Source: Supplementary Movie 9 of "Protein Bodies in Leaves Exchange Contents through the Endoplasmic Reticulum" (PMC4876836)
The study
The authors make Nicotiana benthamiana leaves produce foreign proteins fused to tags (ELP, HFBI or Zera) that induce protein bodies, storage compartments not normally found in leaves. They compare how these bodies form, move and relate to one another and to the endoplasmic reticulum.

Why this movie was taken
It is the photoconversion test for the ELP tag. Abaxial leaf epidermis transiently expressing GFP-ELP was imaged by confocal microscopy 4 days after infiltration. A 405 nm laser irreversibly converts GFP from its green to its red state. The yellow circle is the irradiated region, placed within a single protein body and hit repeatedly (40% laser power, 30 iterations, every "2.30 min" as written). The white outlines are unirradiated regions where intensity was measured. Panels: top left, red channel (photoconverted GFP-ELP); top right, green channel (unconverted GFP-ELP); bottom left, merge; bottom right, empty. The printed clock runs from 0.00 to 23.98 min. Scale bar 10 µm.

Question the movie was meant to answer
What happens over time to the green and red signals in the irradiated region and in the other marked regions?

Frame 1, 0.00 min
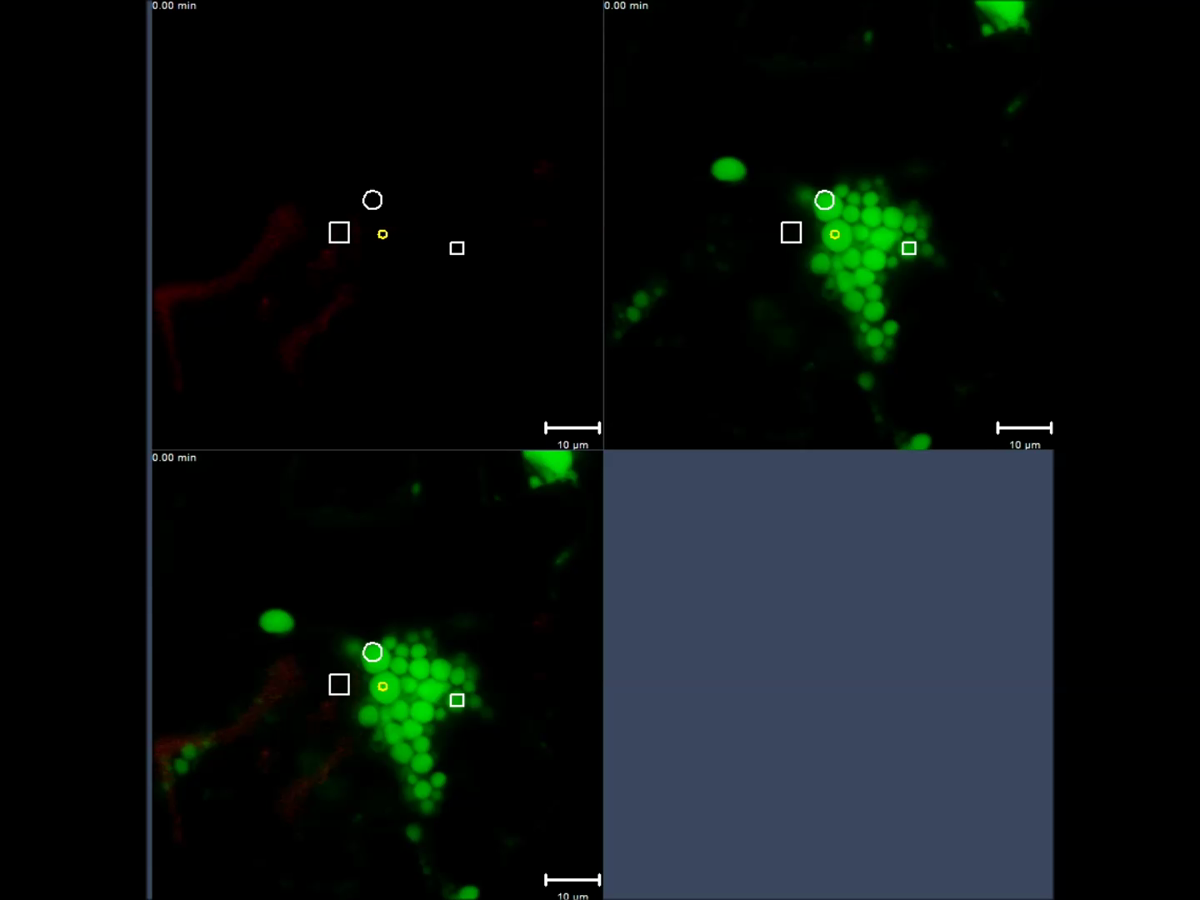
An epidermal cell of the leaf is storing GFP-ELP in protein bodies. In other work, ELP fusions made in the secretory pathway accumulate in the ER, where the elastin-like repeats self-associate into dense droplets bounded by ER-derived membrane. Here dozens of round bodies, from under 1 to about 5 µm across, are packed into a tapering cluster, with smaller groups elsewhere, probably in the thin cytoplasm pressed between vacuole and wall. Each is filled fairly evenly with unconverted GFP-ELP, and the ER between groups is barely visible at this exposure, so most of the fusion protein appears to be in the bodies.

The experiment asks whether that protein stays put. Conversion is irreversible, so converted molecules found outside the irradiated spot must have travelled there. The spot lies inside one large body; measured regions cover a neighbouring body, the cluster's far edge and an area outside it. Spread within the target would show mobile contents; arrival in other bodies would suggest membrane continuity, probably through the ER.

For now the bodies give no detectable converted signal. The faint branching signal nearby lies away from them, so it is probably wall or other autofluorescence, a background to discount later.

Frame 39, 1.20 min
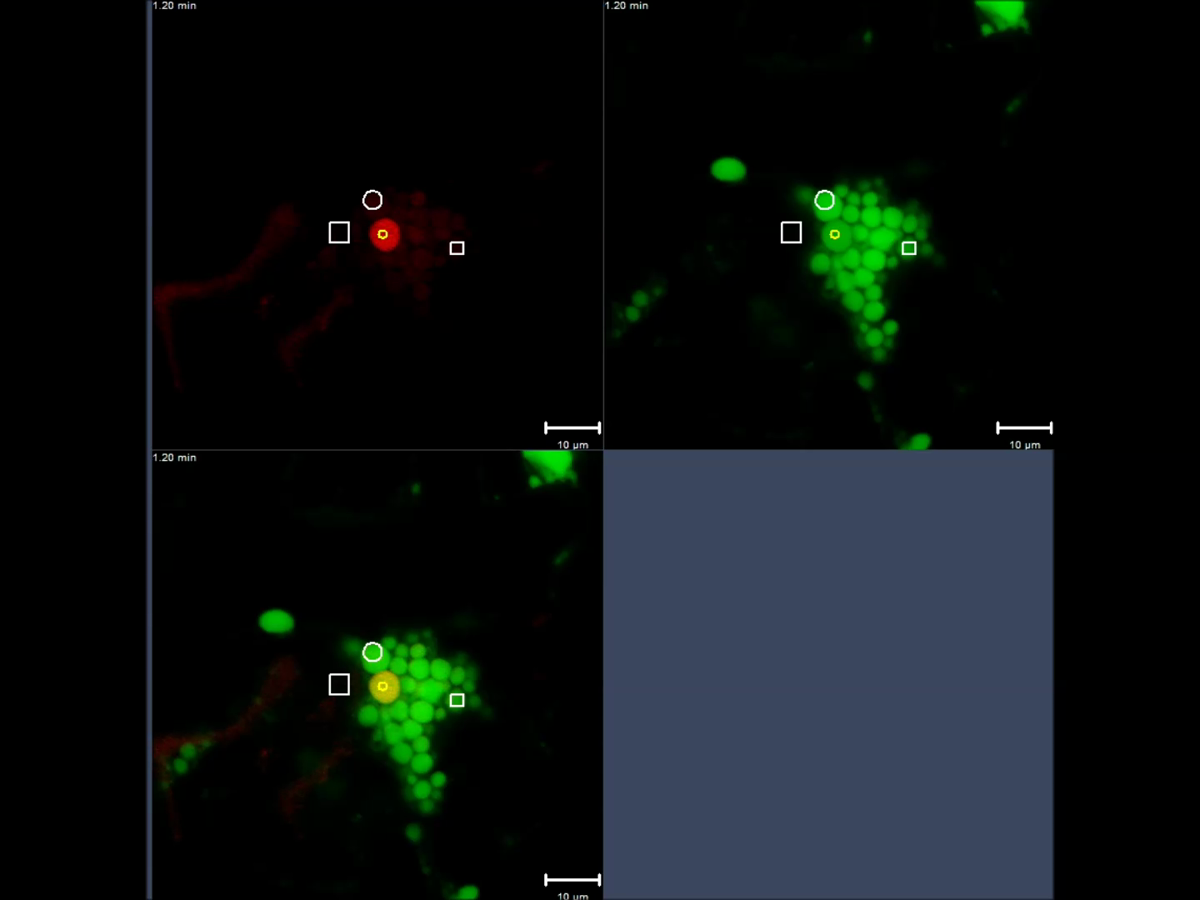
GFP-ELP is mobile inside the irradiated protein body. By clock 0.61 min, the first image after a mark beside the clock at 0.48 min that probably flags the laser, converted protein fills the whole body nearly evenly, although the spot covers only a small part of it. Its unconverted signal falls by about a fifth, also evenly. In earlier bleaching work a single region within a GFP-ELP body could not be darkened alone [PMC3224952], so contents that mix within seconds fit well, although scattered laser light could have widened the converted area.

Other bodies within about 15 µm gain a fainter converted signal, roughly half of it by 0.61 min and the rest by 0.73 min, and then change little. In that same first image their unconverted signal dips by 6–10%, then almost recovers. So brief a dip is probably a reversible dark state of GFP, which would mean that some stray 405 nm light reaches them. Whether that light also converts them, or converted GFP-ELP arrives through shared ER, cannot yet be separated. The separate oval body and distant groups show no gain.

The target stays far brighter than its neighbours in converted GFP-ELP, so most is retained over this short interval.

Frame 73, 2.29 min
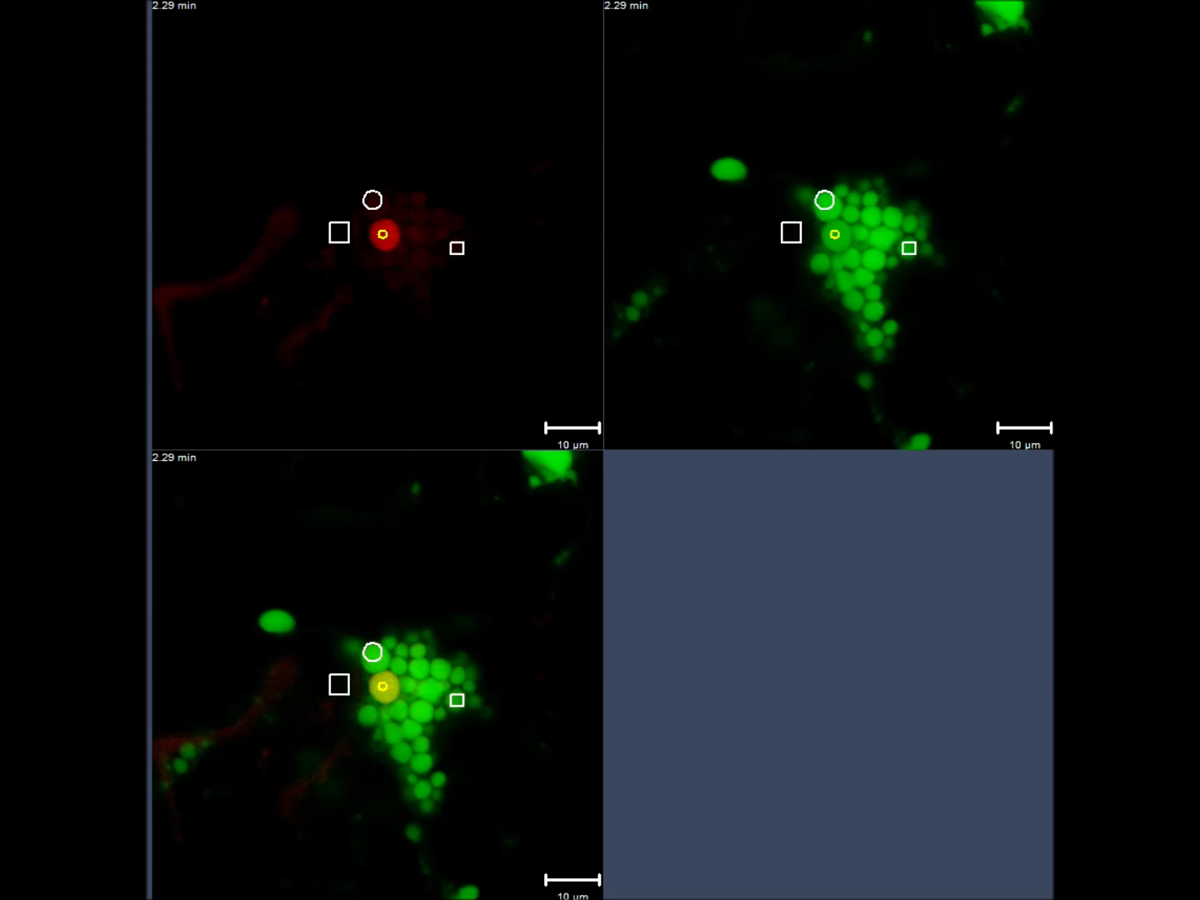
The irradiated body holds on to most of its converted GFP-ELP through this pause between laser treatments. Its converted signal stays high, with at most a slight decline relative to the unconverted signal, and its unconverted GFP-ELP remains below that of adjacent bodies. Slow exchange or bleaching during imaging could each explain so small a drift.

The surrounding bodies keep their faint converted signal without a clear further gain. This weakens the case for steady passage between bodies: the target is still much richer in converted protein, so an open, fast route should keep raising its neighbours. The early rise followed by a plateau fits some stray-light conversion during irradiation, or a brief transfer followed by very slow exchange; these frames cannot separate the two.

The bodies also keep their positions, with no visible fusion or rearrangement, so the cluster is probably confined by crowding or tethering.

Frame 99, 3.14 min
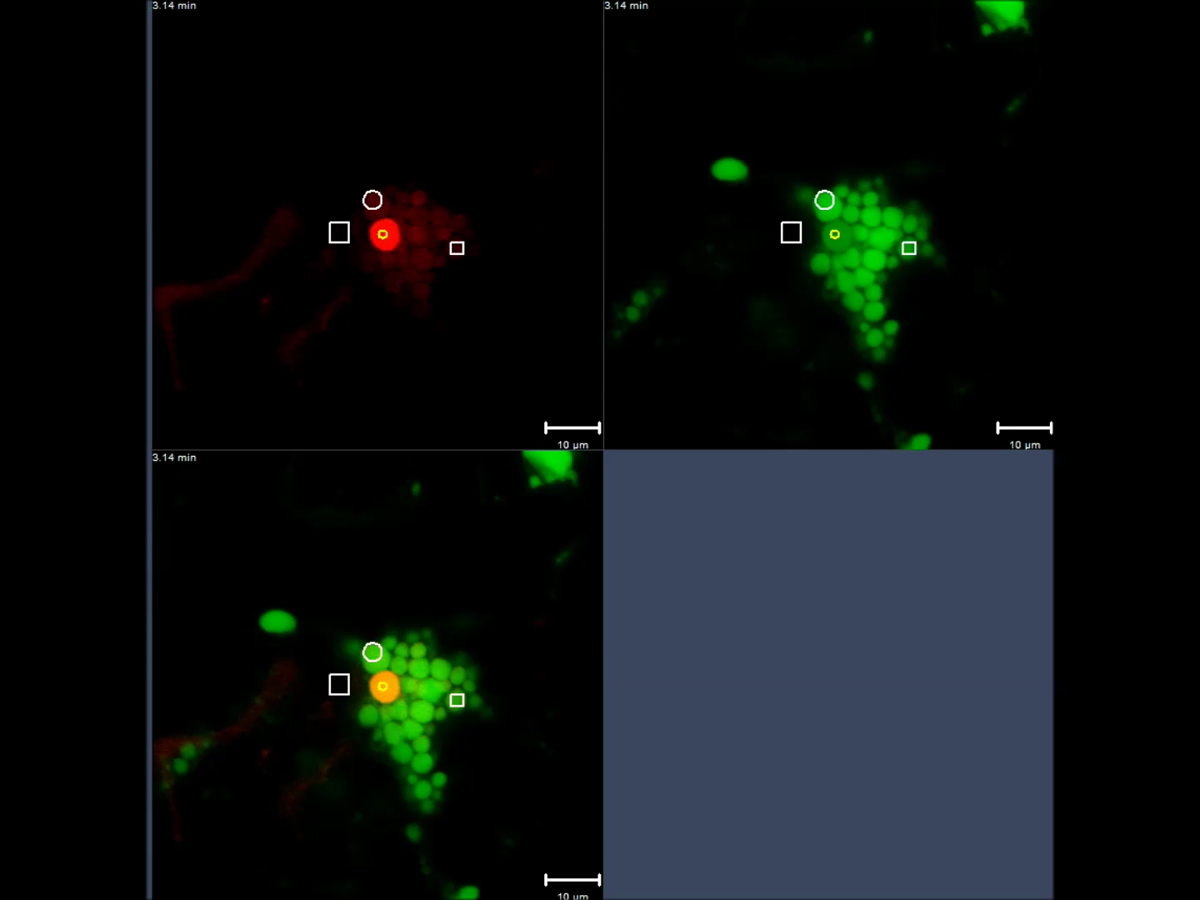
A second round of conversion adds to the protein body's mobile pool of GFP-ELP. Between clock 2.90 and 3.02 min its converted signal jumps well above the first plateau to near the display limit, again evenly to its edge, while its unconverted signal drops further below its neighbours'. Unconverted molecules had therefore remained available to convert, and the interior still appears to mix freely.

The surrounding bodies gain converted GFP-ELP in the same step, after fading slightly through the pause. About half of the gain is present at 3.02 min and the rest by 3.14 min. Their unconverted signal dips by roughly a tenth in that first image and then largely recovers, as it did after the first treatment, so stray 405 nm light probably reaches them. The second half of the gain could be converted molecules leaving a dark state of their own, or GFP-ELP still arriving from the target. The wall-like background does not change, so this is a real gain. It reaches bodies roughly 10 µm away and, faintly, some about 15 µm away, but not clearly the cluster's tapered tip or the separate oval body. Both light spread and passage through nearby ER would fade with distance, so the route remains unresolved.

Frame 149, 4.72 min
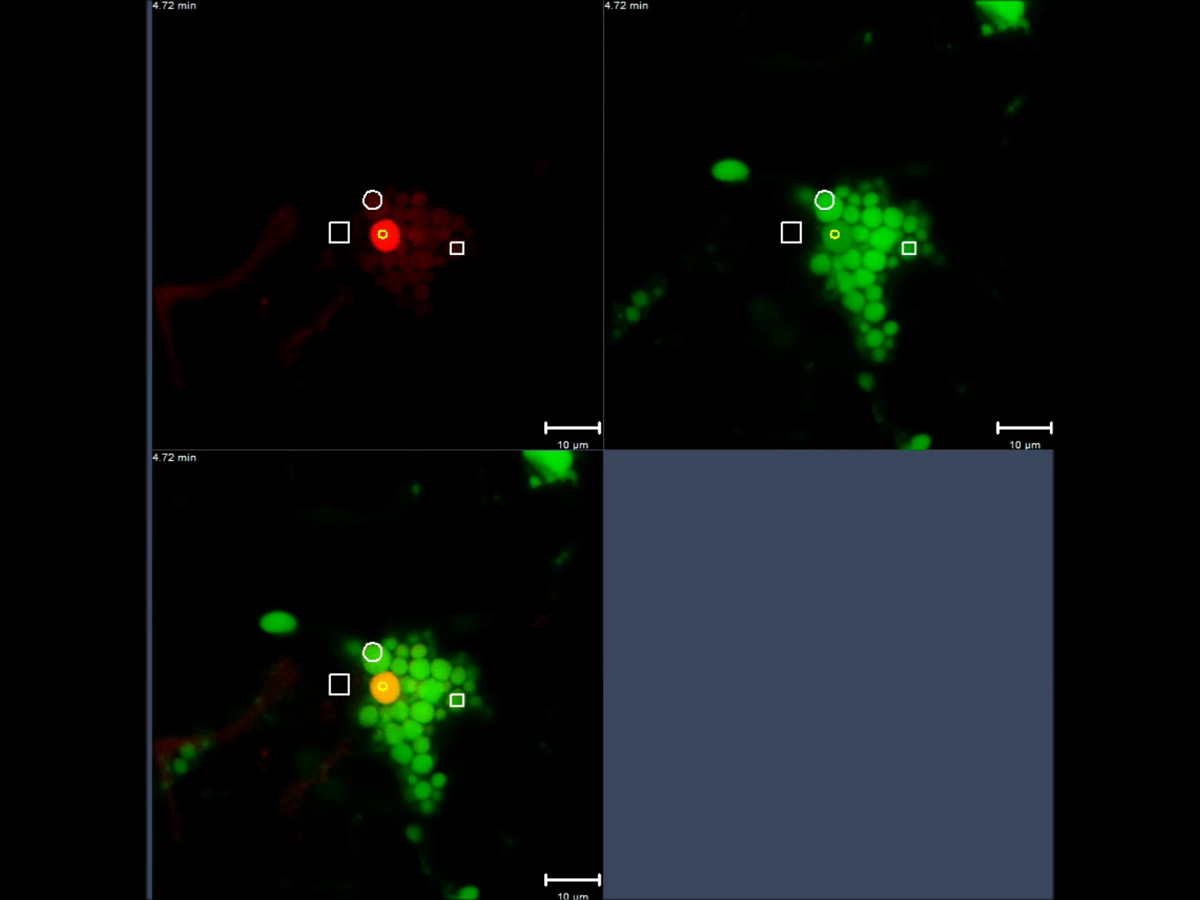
The irradiated body keeps most of its converted GFP-ELP during this second pause, while the balance between the two forms inside it shifts slowly back toward unconverted protein. The shift is gradual and even across the body: its unconverted signal recovers slightly but stays below that of its neighbours, and its converted signal remains by far the strongest in the cluster. Entry of unconverted GFP-ELP through connected ER could cause this. So could GFP molecules returning from a temporary dark state after the laser, or slow bleaching of the converted form.

The surrounding bodies do not keep gaining converted protein; if anything, theirs fades slightly. The small rise seen by 3.14 min therefore did not continue, which weakens the case for sustained net transfer and fits a gain tied to the laser, followed by slight bleaching. Very slow exchange could still be hidden beneath that loss. The bodies remain separate and in place, so fusion is not mixing their contents.

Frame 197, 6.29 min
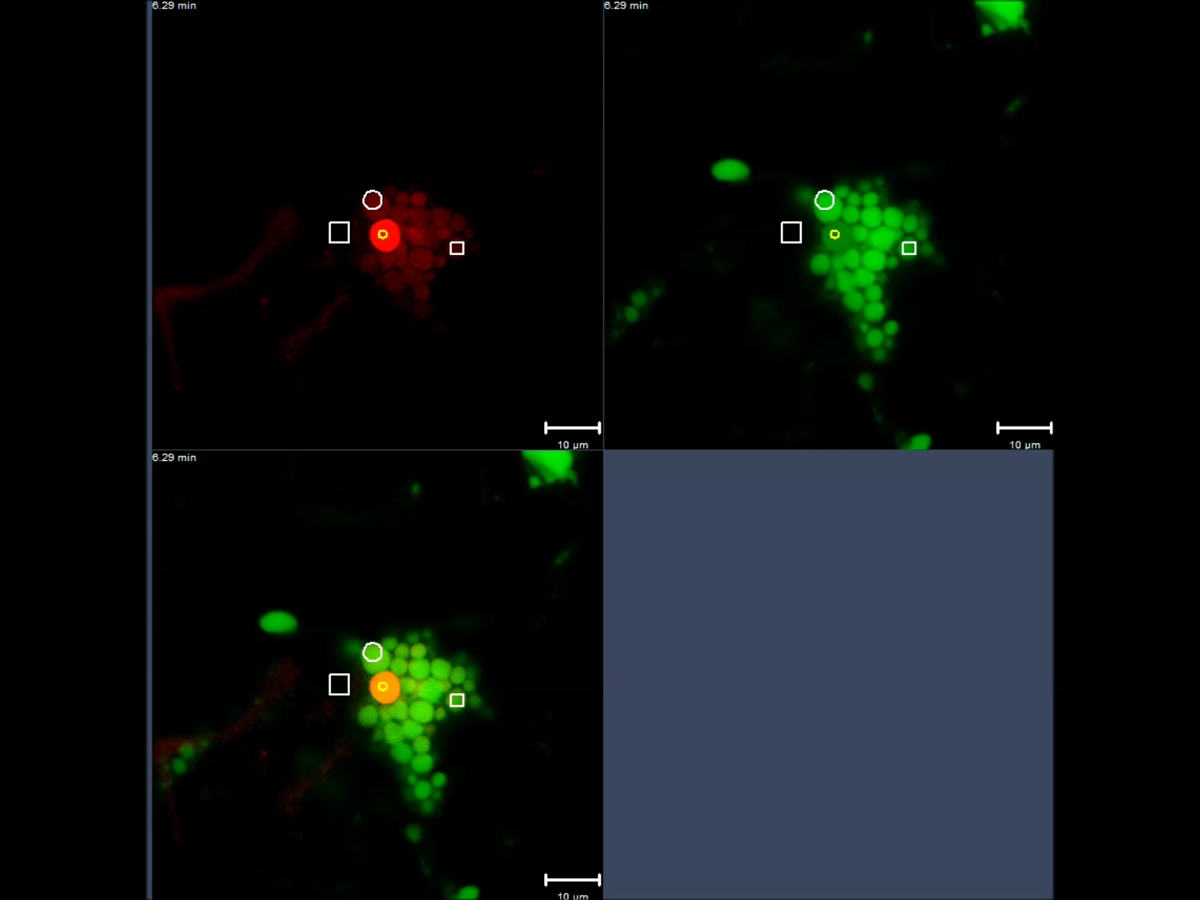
A third round of conversion draws again on the mobile GFP-ELP in the irradiated body and raises converted protein across much of the cluster. Between clock 5.31 and 5.44 min the target's unconverted signal drops further, evenly across it. Its converted signal already sits at the display limit, so the falling unconverted signal is the safer measure. The target therefore still held convertible protein, and its unconverted signal creeps back up a little by 6.29 min.

The surrounding bodies step up with the laser, complete the rise by 5.56 min, then hold or fade slightly, still above their second plateau. The gain does not simply fade with distance: a body about 8 µm away looks at least as rich as some touching the target. It also holds abundant unconverted protein, so total content or focus may contribute, but unequal ER connections are possible. A smaller body close beside the target keeps creeping upward rather than fading, which slow transfer would produce and stray light alone would not. Stepwise accumulation elsewhere fits either stray-light conversion or brief transfer. The oval body and the cluster's far tip still show no clear gain.

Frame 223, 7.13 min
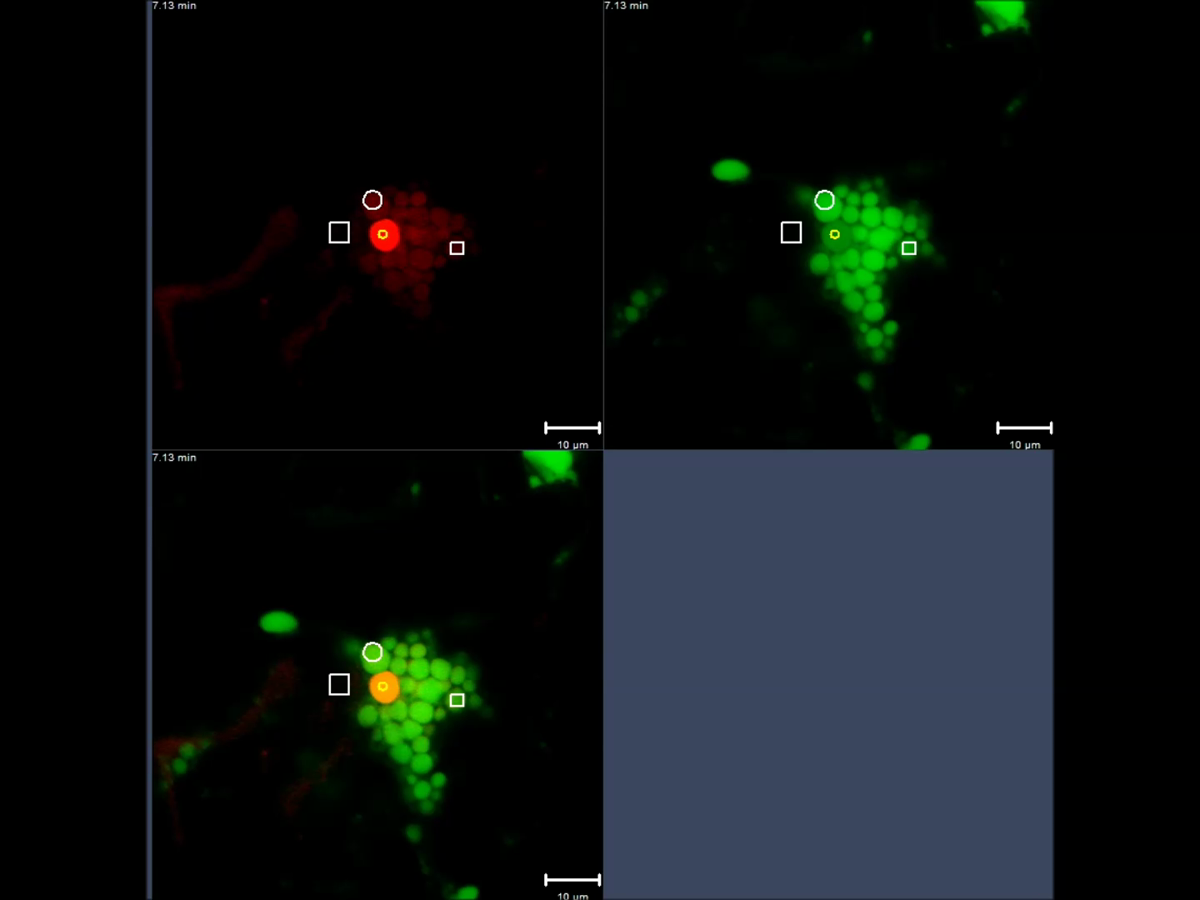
The irradiated body keeps enough converted GFP-ELP to stay by far the richest through the third pause, while its unconverted signal edges upward but remains well below its neighbours'. The rise is small and even across the body. Unconverted GFP-ELP entering through ER or GFP returning from a dark state could supply it. The converted signal sits at the display limit, so a matching loss would not show.

The surrounding bodies lose roughly 5–15% of their converted signal in these 50 seconds, while their unconverted signal holds. The wall-like autofluorescence dims less, so bleaching of the converted form during imaging probably explains most of the fading, and it could hide a slow arrival of converted protein.

For the third time, then, most neighbours stop gaining soon after the laser stops, even though the steep difference from the target persists. That argues against fast, continuously open passage between bodies and favours stray-light conversion during irradiation or brief, limited transfer. Exchange slow enough to be offset by bleaching is still possible. Nothing in the cluster visibly moves or fuses.

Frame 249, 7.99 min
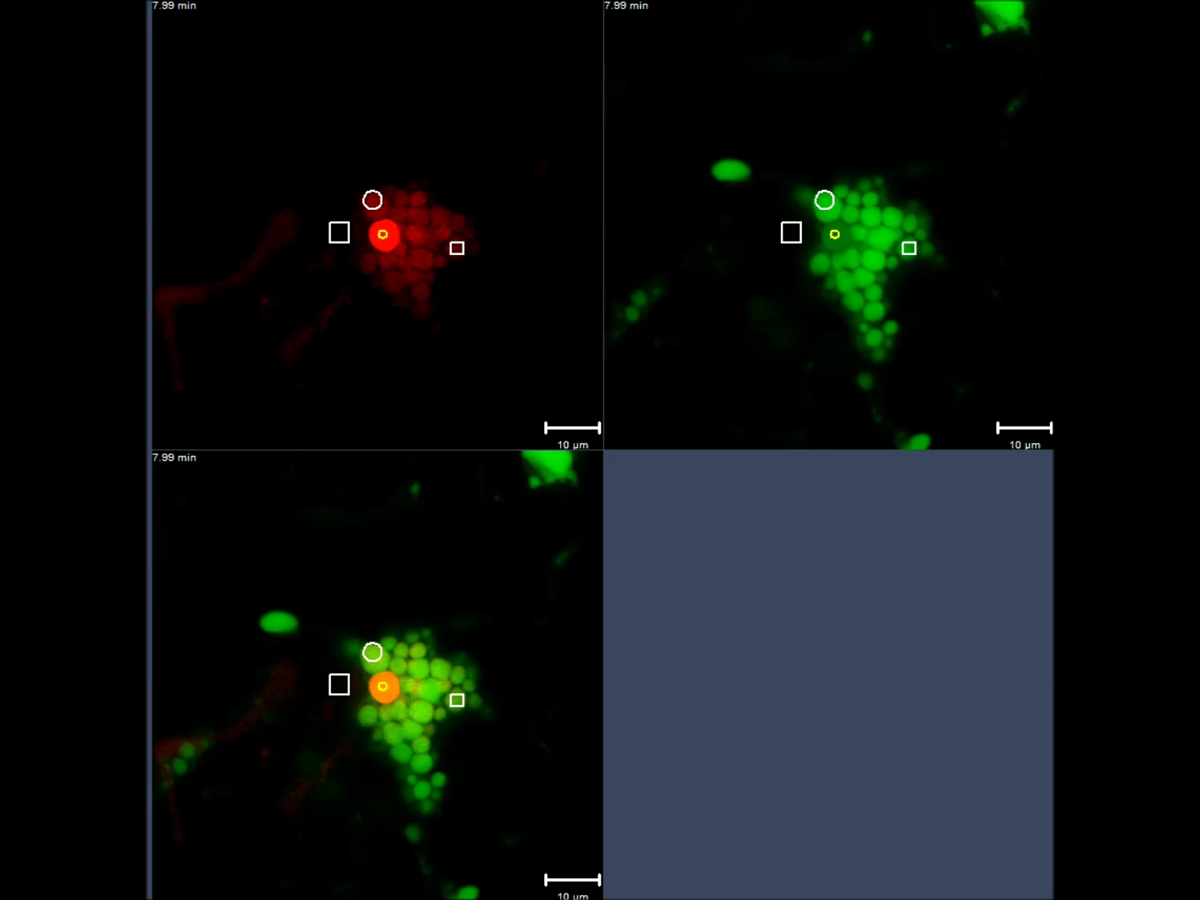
The irradiated body draws down its unconverted GFP-ELP again, and most of the cluster gains converted protein with it. A mark beside the clock at 7.73 min probably flags the fourth laser treatment. The target's unconverted signal is clearly lower at 7.86 min, the next image. Its converted signal is too near the display limit to show how much was added or lost.

The surrounding bodies barely change up to 7.73 min, brighten at 7.86 min, and complete the step by 7.99 min, the marked neighbour included. There is therefore no long lag: the gain starts with the first image after the laser and finishes within about 15 seconds. The unconverted signal across the cluster again dips briefly at 7.86 min, so stray 405 nm light probably reaches these bodies. In the companion Zera-GFP test, unirradiated bodies nearby dim in the same way yet gain almost no converted signal, though the laser dose there was different. Light that dims neighbours need not convert them, so rapid transfer of GFP-ELP through shared ER during and just after irradiation remains a good explanation. The wall-like background stays flat, and the oval body and cluster tip show no clear rise.

